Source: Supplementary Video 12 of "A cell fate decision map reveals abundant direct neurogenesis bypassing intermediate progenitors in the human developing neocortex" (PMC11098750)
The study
The authors film basal radial glial (bRG) cells, neural progenitors that usually carry one or two elongated processes, in slices of human fetal cortex and of iPS-cell-derived cerebral organoids. They then fix and stain the slices (SOX2, EOMES, NEUN) and find the same cells again to identify the daughters' fates.

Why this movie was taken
It belongs to the part asking whether inheriting the mother's basal process is related to daughter fate. It shows a bRG cell in an organoid slice (week 8-10 for this series), with no drug treatment mentioned. The grey signal is GFP from a retrovirus, which fills infected cells and shows their shape; neighbouring infected cells may also be visible. The fate stains are not in the movie. Single panel; spinning-disk, 20x, maximum projection of an 80-100 µm stack. The printed clock, read as hours:minutes, runs from 21:15 to 43:45, about 15 min per frame. Scale bar 20 µm. Which direction is apical is not stated.

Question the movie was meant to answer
How does the bRG cell behave around division, and what happens to its process and to each daughter afterwards?

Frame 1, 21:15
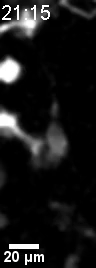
Basal radial glia are neural progenitors that have left the ventricular surface yet keep radial glial polarity, typically through a long basal process. GFP from the retrovirus fills the cytoplasm, so it reports cell shape but not fate, and it reveals only infected cells within a dense, mostly unlabelled tissue. From other work, bRG cells often make a fast jump of the soma along the process just before dividing (mitotic somal translocation, driven by actomyosin), then round up while the thin process persists through mitosis. One daughter usually inherits that fibre, and the other may grow a new one. The experiment asks whether this inheritance relates to which daughter stays a progenitor or differentiates.

The likely subject is the dimly labelled cell, which appears to be in interphase: its soma is an elongated teardrop, roughly 13 by 25 µm, tapering at one pole into a slender process that fades after a few tens of micrometres. The process probably continues beyond where its GFP is detectable. Whether it is basal cannot be settled from this frame. A much brighter neighbour sends a thick process that ends beside this soma, and the projection could make separate cells at different depths seem to touch. Another bright neighbour is compact and round, which could mean mitosis or a dying cell.

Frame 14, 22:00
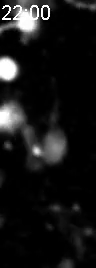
The bRG cell is rounding up while keeping its process, which fits late G2 or entry into mitosis. By 21:30 the soma is still a teardrop; by 22:00 its tapered pole has drawn in, leaving a shorter, broader oval about 15 µm wide. The swelling at the base of the process has thinned, suggesting that cytoplasm has been pulled into the body, and a faint fibre still extends from it. In other cells such rounding comes from cortical actomyosin tension and rising internal pressure. Without a DNA marker, prophase cannot be confirmed. The soma's far pole has barely moved, so there is no translocation jump so far.

The bright neighbour's thick process has lost its continuous signal by 21:30, leaving a bright bead of about 6 µm near the bRG cell; a dimmer strand lies there at 22:00. This could be retraction or fragmentation. The compact round cell stays undivided, which does not settle whether it is mitotic or dying.

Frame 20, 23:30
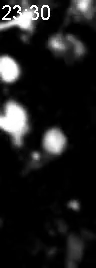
The bRG cell has now rounded up abruptly, which most likely marks mitotic entry. It remains an uneven oval, up to about 23 µm long, until 23:15, with the pole opposite the process tapering. By 23:30 that pole has pulled in by roughly 5 µm, leaving a compact near-sphere about 15-17 µm across. Its GFP brightens gradually, then sharply, probably because the cytoplasm is gathered into a thicker body. My earlier reading of 22:00 as possible mitotic entry was premature; the cell was probably still in G2. The centre shifts only a few micrometres toward the process, attributable to rounding, so there is still no clear translocation jump.

The faint process is visible through 23:15 but not at 23:30. It may have thinned below detection as cytoplasm drained into the soma, so its loss cannot be concluded.

The bright neighbour briefly spreads a broad veil at 22:15, withdraws it, then extends a short protrusion, showing an active cell edge. The round cell remains undivided after more than two hours, making ordinary mitosis less likely.

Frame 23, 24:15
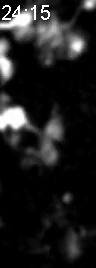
The bRG cell has divided, and its two daughters are already leaving the rounded state. The mother stays a compact sphere at 23:45; by 24:00 two bodies lie about 15 µm apart, so anaphase and furrowing fall within that gap. This confirms the 23:30 rounding as mitotic.

The daughters differ at first: one is still spherical, while its sister is angular, with drawn-out corners, suggesting earlier respreading. By 24:15 both are elongated and dimmer, as expected when mitotic cortical tension relaxes and cytoplasm spreads into thinner shapes.

The initially round daughter now tapers into a roughly 10 µm process pointing away from its sister. This could be the mother's fibre refilling with GFP or new growth; the fibre's disappearance from view at mitosis prevents a firm choice. Wisps beside the sister predate division and may belong to a neighbour.

The bright neighbour extends a thin process toward the pair. The compact round cell elongates into two lobes, reopening division as a possibility, though fragmentation or overlap remains possible.

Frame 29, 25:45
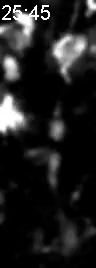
The two daughters are re-establishing polarity in opposite directions and separating. Until 25:15 they remain compact and touching, divided by a clear cleft. Between 25:15 and 25:45 the daughter opposite the process-bearing one extends a thin tip away from its sister and stretches into a spindle about 20 µm long, opening a gap of several micrometres. Cytoplasm probably flows into the new extension, pulling the body outward; GFP alone cannot show whether the last midbody bridge has been cut.

Its sister stays almost stationary and keeps its process in every frame. A swelling moves within it early on, and a faint strand briefly continues beyond its tip around 24:45-25:00. This strand runs within a micrometre or two of the course the mother's fibre took before mitosis, which favours refilling of an inherited fibre over new growth. In human radial glia the fibre can thin almost to invisibility in M phase and then thicken again in one daughter (PMC5290330). The strand also meets the neighbour ahead, so a neighbour's process lying along the same path remains possible.

A dim side arm now seems to join the elongating daughter, but overlap remains possible. The bright neighbour withdraws its thin process, and the two-lobed cell is a single oval again, weakening the division reading.

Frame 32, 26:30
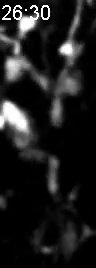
The process-bearing daughter, nearly stationary until now, is moving along its process away from its sister. By 26:00 its body narrows toward the process while its rear stays put. From 26:00 to 26:30 the rear advances about 10 µm and the cell becomes a rod. This order suggests that cytoplasm enters the leading side before the rear is pulled up, perhaps by actomyosin contraction or microtubule motors; GFP cannot distinguish them. The other daughter remains a slim rod and shifts only 2-3 µm outward, so the process-bearing cell does most of the separating. The gap reaches roughly 22 µm with no visible bridge, making completed abscission likelier but unproven.

A neighbour ahead spreads a thin veil around dark spaces, then condenses into a bright body, with a dim lobe overlapping the daughter's process tip. Contact is possible, but the process can no longer be traced. The bright neighbour's dim lobe now approaches the side arm, strengthening doubt that this arm belongs to the second daughter.

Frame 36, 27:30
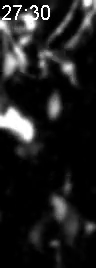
The daughter that left mitosis without a clear process now makes a rapid, two-step translocation away from its sister. It stays almost in place until 27:00 while a thin leading extension appears, meeting the faint process of a dim cell that already lay ahead. By 27:15 the cell is stretched to over 30 µm, with a thin trailing tail, and by 27:30 it is a compact, brighter body about 15 µm long at the far end, against that dim cell. Its rear has advanced roughly 20 µm, mostly in the last 15 minutes. This resembles saltatory migration, in which the leading side extends before the soma is pulled or squeezed forward, probably by actomyosin or microtubule motors. Brightening fits cytoplasm regathering.

The gap between the daughters is now about 50 µm with no visible bridge, so abscission is very likely. The side arm stays behind near the bright neighbour, so it was probably never this daughter's.

The process-bearing daughter shifts slightly and shortens into a tapered oval. As the neighbour ahead pulls in its dim lobe, no process is visible; it may have retracted or thinned below detection.

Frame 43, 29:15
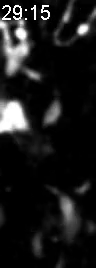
Both daughters have stopped travelling and are reshaping in place, which points to repolarisation after the earlier bursts. The daughter that had just translocated stays within a few micrometres of where it landed, but it goes from compact to tapered. From 28:45 a thin process of roughly 8 µm projects from the pole facing its sister. This could be new growth, its trailing tail refilling with GFP, or a neighbour's fibre touching it. Its other end seems to lengthen, but the dim cell already lay there and now overlaps it, so the two can no longer be outlined separately. A small swelling beside it, briefly joined to it by a faint strand around 28:00-28:15, has been in this area since 22:00, hours before the daughter arrived. It therefore belongs to a neighbour's process rather than to a tail remnant.

The initially process-bearing daughter tilts and becomes angular, with a point now directed back toward its sister's side. The neighbour ahead has gathered its veil into a swelling that travels up a looped process. With that overlap gone, no process shows until 28:15, and then a faint wisp lies at the former process pole in each frame from 28:30. Thinning of a persistent fibre, or early regrowth at the same pole, fits better than lasting loss.

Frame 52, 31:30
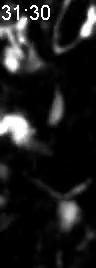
The two daughters stay where they settled, and the clearest process activity belongs to the initially process-bearing one. It becomes a teardrop pointing to its former process pole, carries a thin process there by 30:30-30:45 and then remains spindle-shaped. This suggests regrowth or refilling of a process, with polarity retained; a very thin persistent fibre remains possible. Its soma makes no clear advance.

The daughter that had translocated seems to carry two arms toward its sister. By 30:15 two faint arms converge on that pole; at 30:45 the arm pointing away from the bright neighbour runs unbroken into the soma, and by 31:15 both show as a V. That arm holds the swelling that was there before the daughter arrived, and a narrow dim gap separates V and soma by 31:30. The arms are therefore more likely neighbouring fibres that cross or touch the cell than its own branched process. The body becomes broader and compact, but it overlaps the dim cell, so regathered cytoplasm and superposition look alike.

The neighbour ahead partitions into shifting bright lobes, then spreads a fan-like, probably actin-driven sheet nearby, without visible contact.

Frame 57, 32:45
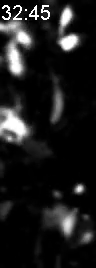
The initially process-bearing daughter is rebuilding a process from its former process pole, supporting regrowth or refilling with retained polarity. From 32:00 a thin process projects away from its sister; it reaches roughly 10 µm at 32:15, fades at 32:30 and is visible again at 32:45. The soma narrows but barely advances, so cytoplasm probably shifts into the process without soma translocation.

Beside the other daughter the V breaks up. From 32:00 one arm condenses into a bright bead away from the soma, the form it had before the daughter came, while the other thins to a small spot. This supports neighbouring fibres rather than a branched process of the daughter. The overlapped body splits into a bright, narrow wedge and a broadening dim lobe, probably as two cells slide apart. Continuity of brightness favours the wedge as the daughter, but after hours of overlap that identity is not certain, and the lobe could also be a spreading edge.

The looped neighbour seems to move by nucleokinesis: a swelling forms at its bend, then a bright soma-sized body occupies it by 32:30. The nearby fan-like sheet withdraws.

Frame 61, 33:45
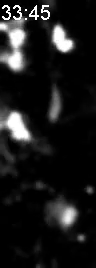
The two daughters hold position, so separation remains paused while their shapes and fine processes keep changing. The initially process-bearing daughter keeps its polarity: its thin process stays at the same pole, faint at 33:00-33:15, clearer and longer at 33:30, then shorter at 33:45. Its soma scarcely advances, so this is probably GFP-filled cytoplasm entering and leaving a fine, persistent extension.

The other daughter's bright body rounds from a narrow wedge into a compact oval, probably by regathering cytoplasm; the accompanying dim lobe persists, making a transient spreading edge less likely than an overlapping cell. The small spot near it becomes a short strand at 33:00, then a swelling moves away along a faint beaded fibre, reaching back toward the dim lobe. This suggests material travelling in a surviving process, possibly that cell's or a neighbour's rather than the daughter's. The outlying bead drifts outward and dims, without any link to the daughter.

The looped neighbour draws its two parts together into a compact, bent body.

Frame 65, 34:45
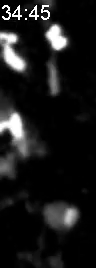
The initially process-bearing daughter ends its long pause and translocates along its process, away from its sister. Its leading process strengthens first: by 34:15 a thin fibre runs ahead almost to the looped neighbour while the soma's rear has barely moved. From 34:15 to 34:45 the rear advances by roughly two-thirds of the cell's length, and the fibre shortens as the soma moves into its path. This two-step order again suggests saltatory movement, with the nucleus probably pulled or squeezed forward, and it supports the polarity inferred from the flickering process. The leading end now reaches the neighbour, which stays compact; contact or overlap cannot be distinguished.

The other daughter's bright body does not travel. The dim lobe beside it fills out into a smooth, rounded body, strengthening the view that it is a separate, overlapping cell. Rounding before mitosis is possible, but GFP shows no chromosomes. A faint fibre below it brightens at 34:00-34:15; fibres ran there before the dim lobe appeared, so its ownership is uncertain. The outlying bead fades, so its assignment stays unresolved.

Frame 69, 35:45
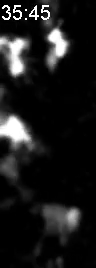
The initially process-bearing daughter completes another translocation away from its sister, and its rear now catches up. The rear advances slowly until 35:00; by 35:15 the cell is broad in front with a tapered tail, and by 35:30 it is a compact body beside the looped neighbour. In this hour the rear gains about 17 µm, nearly the starting cell length, then almost stops, which brings the whole move since 34:15 to roughly 33 µm. This fits cytoplasm, and probably the nucleus, moving forward before the tail is retracted. Part of the daughter may lie over or under the neighbour, so contact and the owner of a fine spike beyond it remain uncertain.

The other daughter's bright body stays put. The dim cell beside it loses its roundness and becomes angular without dividing, weakening my premitotic suggestion. Two fibres run below the pair, along lines already occupied before the dim cell appeared; the one nearer the bright body thickens from 35:15. It could be a process of either cell or an older neighbouring fibre that they touch.

A bright neighbour briefly fans out a veil at 35:30, then shifts cytoplasm into its branch point.

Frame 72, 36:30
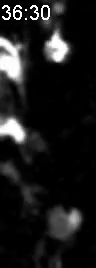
The initially process-bearing daughter keeps drawing its rear in behind the earlier advance. Its visible tail shortens steadily until, by 36:30, only a dim flank shows beside the looped neighbour. This fits tail retraction or further slow forward movement; the neighbour's bright GFP hides its front and its process. The neighbour itself gathers from a bent, two-part body into a compact, rounded one by 36:15, with a spike away from the other daughter at 36:30. Rounding could precede mitosis, but nucleokinesis or overlap would look similar.

The other daughter's bright body stays put. The dim cell beside it is angular and drawn toward the fibres below at 36:15, then becomes a smooth sphere by 36:30, with those fibres fainter at its edge. This abrupt rounding revives the premitotic possibility, without proof. The continuity at 36:15 makes the fibres likelier to be the dim cell's than the daughter's, although contact with older fibres would look the same.

The bright neighbour near the edge fills a soma-sized body beneath its arched process, probably nucleokinesis.

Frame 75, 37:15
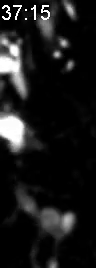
The looped neighbour has most likely died. Its compact body breaks up by 36:45 into several bright, smooth spheres beside a dimmer mass, and by 37:15 three separate, fading spheres remain. Membrane blebbing into apoptotic bodies fits this speed and form; mitosis does not, so my earlier nucleokinesis and premitotic readings of its rounding now look wrong.

The initially process-bearing daughter is probably the dim cell that emerges alongside. Its flank lies against the fragments at 36:45, becomes a rod by 37:00, and its rear then withdraws past them, away from its sister. Its brightness matches the daughter's before the overlap, which suggests that it survived and is still translocating. However, another dim structure already stood beyond the neighbour, so its identity stays uncertain.

The other daughter's bright body stays put. The dim cell beside it loses its sphere by 36:45 without dividing and tapers into the fibres below, again weakening mitosis; whether it owns those older fibres or only touches them is open. Another dim cell lengthens, then shortens while advancing until it reaches this cell, possibly in contact.

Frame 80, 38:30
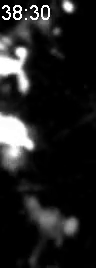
The two daughters now both seem close to rest. The one whose bright body has long been parked turns briefly angular around 38:00, then becomes a compact oval by 38:30, with a narrow dark gap separating it from the dim cell. It has no process that can confidently be called its own. The dim cell that is probably its sister draws its rear about 6 µm farther away by 38:00, consistent with slow translocation rather than another jump, and then stops, with its rear edging slightly back by 38:30.

The three fragments stay separate, shrink and dim one after another, until only a small sphere and a wisp remain by 38:30. This supports death of the looped neighbour; engulfment by unlabelled cells or GFP loss could explain the fading.

The dim cell beside the parked daughter becomes angular and appears to merge with the one that reached it, although projection could join them. One lower fibre runs into this pair while the other shortens to a stub, compatible with dim-cell ownership or contact. The large bright neighbour spreads and withdraws a veil, leaving a blunt protrusion, then shows a diffuse lobe at 38:30.

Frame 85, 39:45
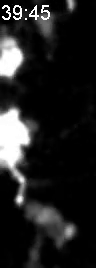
The large bright neighbour sends out a leading process and then draws it back while its base fills with cytoplasm, as the parked daughter stays put. The diffuse lobe of 38:30 becomes a broad process reaching the dim pair by 38:45. It carries a foot-like swelling at 39:00, narrows to a strand, and ends as a kinked, beaded process drawing back from the pair. From 39:15 to 39:45 its base fills with bright cytoplasm. That could precede nucleokinesis, but the main body does not visibly shift, so probing and partial retraction fit as well. Contact is possible, but projection cannot prove it.

The parked daughter's bright body dims and shrinks somewhat, and its dark gap from the dim cells disappears. Shape change or overlap could explain this; fusion need not be inferred. The dim pair condenses into one oblong mass that keeps its lower fibre.

The last apoptotic fragments fade further. A dim cell nearby, possibly the departing daughter, becomes a wedge whose thin tip points toward them. The other bright neighbour, near the edge, draws its two branches into a compact body, again suggesting nucleokinesis or process retraction.

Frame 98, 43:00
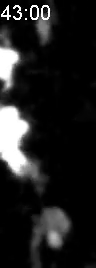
The parked daughter finally shifts, though only by about its own diameter, away from its sister. Its bright body drops by 40:15 and projects a thin tip ahead, in the direction it moved, at 40:30-40:45; the tip is then lost and the body barely moves. At 40:45 the dim cell tapers into this body, so it could instead be a swelling in that cell's process; its small size makes me less sure of its identity.

The dim mass resolves by 42:00 into a rounded body beside the bright one and a small lobe on the lower fibre, favouring overlapping cells over fusion. The rounded body remains undivided.

The large bright neighbour floods its thin process with cytoplasm by 40:15, pulls it back into a broad foot by 42:30, then re-extends a thick process with a dim fringe by 43:00. Its main body stays put, so this is probably actin-driven probing rather than nucleokinesis.

The possible departing daughter changes from a wedge to a rod as cytoplasm fills its end facing its sister. That end moves by only a few micrometres either way, with no lasting withdrawal, so the cell is no longer leaving.

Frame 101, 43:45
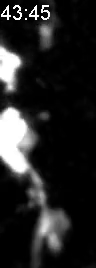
The two putative daughters end the movie nearly stationary while the large bright neighbour probes between them. By 43:15 its foot frames a dark space and a thin strand reaches the dim rounded body. By 43:30 the foot becomes ragged lobes, with a faint veil off the main body that is gone by 43:45, fitting rapid actin-driven ruffling and withdrawal. A dim lobe now abuts that body; it could be a collapsed veil or a cell swelling that moved along the strand.

At 43:45 the strand runs almost unbroken into the lower fibre, with a bright swelling at the junction. This fibre may therefore be part of a longer process passing the dim cell rather than that cell's own. The dim body narrows without dividing.

The small parked body merely elongates, and the possible departing daughter remains a short rod. The movie thus shows division, repolarisation and saltatory separation, but late identities, final process ownership and daughter fates remain unresolved without the stains.

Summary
A basal radial glial (bRG) cell keeps its polarity through a long process, rounds to divide, and its daughters then rebuild polarity and move. Here the GFP-filled mother bears one thin process at 21:15, begins shortening by 22:00 and rounds abruptly at 23:30 without a clear translocation jump. It divides between 23:45 and 24:00. By 24:15 one daughter tapers into a process at what appears to be the mother's process pole; by 25:45 its sister stretches the opposite way. The process-bearing daughter advances first (rear about 10 µm, 26:00-26:30), then its sister jumps about 20 µm (27:00-27:30), landing against a dim cell. Both pause, changing shape. The process-bearing daughter re-extends a thin process and translocates again by roughly 33 µm (34:15-35:30). This leading-side-first, rear-later order resembles saltatory migration, probably with actomyosin or microtubule motors moving the soma. A neighbour fragments by 36:45, most likely dying. The putative daughters end nearly at rest, and neither visibly divides by 43:45.

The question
The movie answers partly. It shows rounding (23:30), division (24:00) and opposite separation (24:15-27:30) clearly. One daughter probably inherits the mother's process: it tapers at the same pole from 24:15, a strand at 25:00 follows the mother's former fibre path, and a process or wisp is seen there again from 28:30. However, the fibre is undetectable around 23:30-23:45 and again at about 27:00-28:15. Thinning and refilling, known from M-phase radial glia (PMC5290330), is favoured but not separated from loss and regrowth. The sister, without a clear process at first, extends a leading tip by 25:45; its later arms probably belong to neighbours, since one holds a swelling that was there before it arrived. Whether the process is basal is unknown. Daughter fates are not shown, so the inheritance-fate link needs the stains. Identities are doubtful for the sister once it overlaps the dim cell (from about 28:45, and after 32:30) and for the process-bearing daughter after about 36:30.

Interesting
First, the daughter without an obvious inherited process makes the fastest jump (27:00-27:30), although the process-bearing daughter later covers more ground. A long inherited fibre may therefore not be needed for fast translocation. I am fairly sure of the jump, less of the missing fibre, and its leading tip met a neighbour's process that could have guided it. Membrane and nuclear reporters, with myosin II or dynein inhibition, across many divisions would test this.

Second, the process-bearing daughter's process vanishes and reappears at the same pole (24:15, 28:30, 30:30, 32:00-33:45) before movement resumes there at 34:15. A polarity memory or a persistent, GFP-poor fibre could guide it. I am moderately sure; membrane-targeted label at higher resolution, and laser cutting of the fibre, would distinguish these.

Third, the looped neighbour fragments (36:45-37:15) soon after the daughter reaches it. Death is likely, but a causal link is only a guess: contact is unproven, and viral, light or slice stress is possible. A caspase reporter, uninfected controls and comparison of death rates near and far from migrating cells would help.

